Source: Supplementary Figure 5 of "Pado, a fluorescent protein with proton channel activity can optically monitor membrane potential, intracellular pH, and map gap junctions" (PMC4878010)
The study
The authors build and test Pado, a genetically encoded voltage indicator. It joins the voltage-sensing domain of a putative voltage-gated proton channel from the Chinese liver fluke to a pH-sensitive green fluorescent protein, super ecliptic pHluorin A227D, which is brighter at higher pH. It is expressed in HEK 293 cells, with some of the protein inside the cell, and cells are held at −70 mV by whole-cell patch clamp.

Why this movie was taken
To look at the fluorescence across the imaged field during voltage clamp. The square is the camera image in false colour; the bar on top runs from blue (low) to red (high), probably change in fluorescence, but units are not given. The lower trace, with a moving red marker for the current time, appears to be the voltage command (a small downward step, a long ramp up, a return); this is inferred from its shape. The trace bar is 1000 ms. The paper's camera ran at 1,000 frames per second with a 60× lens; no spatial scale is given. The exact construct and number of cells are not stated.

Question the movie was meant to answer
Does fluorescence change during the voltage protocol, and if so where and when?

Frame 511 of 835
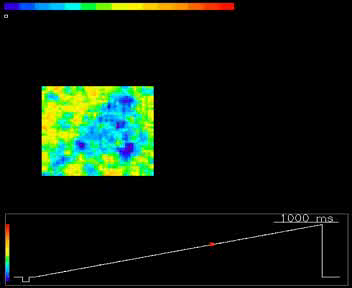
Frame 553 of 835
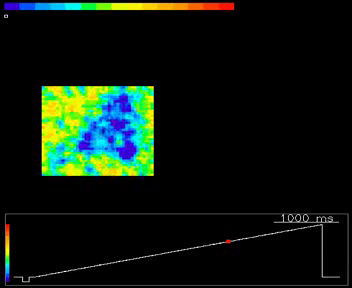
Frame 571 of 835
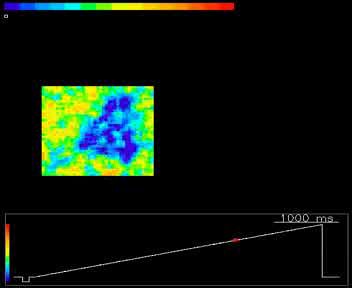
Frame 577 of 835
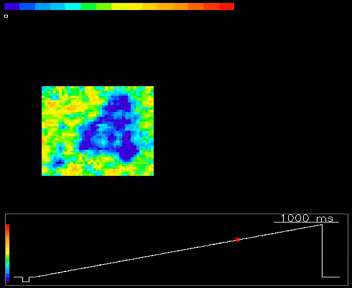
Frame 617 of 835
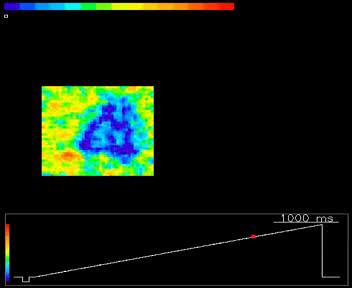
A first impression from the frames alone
The lower-left area brightens first although its dimming was weaker. Seen: this place darkens with the main cell (clear at frames 511-525) but less strongly and over less area. It is above baseline by frame 617, while the main cell is still near its deepest. A coupled neighbour should feel equal or smaller depolarization than the clamped cell, so it would be expected to reverse later. Inference: a neighbour joined by gap junctions but poorly dialysed by the pipette would have less pH buffer and could alkalinize faster on a smaller voltage. A thin lobe with much membrane per volume is the other good candidate. If it is a neighbour, Pado's pH signal could mark coupled cells more visibly than its voltage signal.

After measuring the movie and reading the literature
A cell's lower-left tail turns alkaline first
In one recording of one voltage-clamped cell, the lower-left tail brightens, a sign of rising pH, about half a second before the cell body; it looks like part of the same cell, but why it leads is untested.

A cell expressing Pado is ramped from -70 to +130 mV. Depolarisation dims the indicator; at strong depolarisation its proton channel opens, protons leave, and rising internal pH brightens it. The first reader saw a lower-left area brighten before the main cell although it had dimmed less, and proposed a gap-junction neighbour, or else a thin lobe.

Two limits come first. This is one cell, one trial, with no other movie. No membrane stain, tracer, junction blocker or thickness is available, so neither cell continuity nor mechanism was tested directly.

The early brightening is real. The lower-left box returns to baseline at frame 607, near +80 mV, and the body at 697, near +104 mV, about 540 ms later. All 305 tail pixels return before frame 640 and none of 3,209 pixels beyond the neck does.

The weaker dimming depends on the comparison. Against the body, the area dims 0.90-1.03 times as much until frame 531, and its dip is then cut short by the pH signal. Against the adjoining corner it is weaker throughout, which leaves room for partial coupling.

The supplement shows what the area probably is. At rest there is a single triangular cell with a continuous tail, on which the authors placed ROI 1. By my reading its trace rises most, and its step on repolarisation is the largest of the 4 regions, about 4.8%. A passively coupled neighbour should not show the largest voltage step, and in the paper's one coupled pair the unclamped cell rose less. Against this, the delay steps sharply at the neck, which a border or a constriction would both give. I put a tail of the same cell at 84%.

Why it leads is inferred. Much membrane around little volume, with slow exchange through the neck, fits the authors' remark that cell volume shapes the pH wave. But projected width does not predict timing within the body, and runs the wrong way inside the tail; the tail tip is later than its base; and a bright spot inside the body also reverses early. I hold this cause at 55%. Less pipette buffer in the tail is a serious alternative, since buffer suppresses the rise in Figures 4 and 6, and channel density is another.

The paper already reports the phenomenon: pH 'changes initially at the three corners of the cell and converges in the middle', and it plots the tail's lead. What is added is the delay, the dimming comparison and the failed width test, for this one cell.

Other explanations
(1) Gap-junction-coupled neighbour, poorly dialysed: about 12%. For: step in delay at the neck, weaker dimming than the adjoining corner, HEK cells couple. Against: one continuous resting profile, largest repolarisation step of the 4 ROIs; in the paper's 1 coupled pair the unclamped cell rose less, though that is a different construct with no voltage signal. Not excluded.
(2) More channel per membrane in the tail: about 15% as main cause. For: large step. Against: rise relative to step is still largest. Untested.
(3) Less pipette buffer reaching the tail of the same cell: about 20% as main cause. For: 100 mM HEPES cuts the pH rise (Figs 4 and 6); a narrow neck would slow delivery. Against: nothing direct; pipette position not shown. Untested.
(4) Indicator inside the cell, reporting pH but not voltage: likely for the early bright spot (667), which coincides roughly with the bright patch at rest; poor for the tail, whose dimming equals the body's and whose step is largest. Below 5% for the tail.
(5) Artefact of drift, focus, bleaching or display: below 3%. Against: same outline dim and bright, no duplicated kept frames, flat upper-left background, same lead in the authors' dF/F traces. A strip below the cell does dip to -1.3, probably scattered light.
Rivals 2 and 3 concern the cause within one cell and are not exclusive of the best explanation.

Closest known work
Nearest: PMC4878010 (source, opened). Same recording; it plots the early, larger rise in the tail, says the three corners change first, and credits cell volume. Left as new: only the delay (about 540 ms, 25 mV, 1 cell), the comparison of early dimming, and the finding that projected width does not predict timing within the body. Its Fig. 7 (opened) is an actual coupled pair: smaller rise in the unclamped cell.
PMC12786307 (opened, matched passages only): Hv1-pHluorin in E. coli shows local pH differences, with acidic poles put down to channel clustering; different organism, scale and sign.
PMC3819673 (opening of abstract in search result only, not opened): voltage imaging of gap-junction networks, without proton channels.
PMC5938591 (keyword search inside the paper, no match, so not informative). Six searches gave no other paper imaging this; openly licensed PMC only.

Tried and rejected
Smaller depolarisation in the tail: not seen against the body or in the S4 steps, but seen against the adjoining corner, so unresolved. Surface-to-volume tested by projected width: failed within the body and within the tail, and the probability was lowered. A border tested by delay along the tail axis: steep but graded, indecisive. Noise and box choice: 279 random body boxes, and a resampling giving 90-96 frames that carries baseline noise only and understates uncertainty. Late amplitudes dropped because of clipping. The legend's 'every tenth frame' does not fit 835 frames in a 5.04 s trace (about 6.03 ms per file frame); marker and trace were used, and they agree with S6's labels.

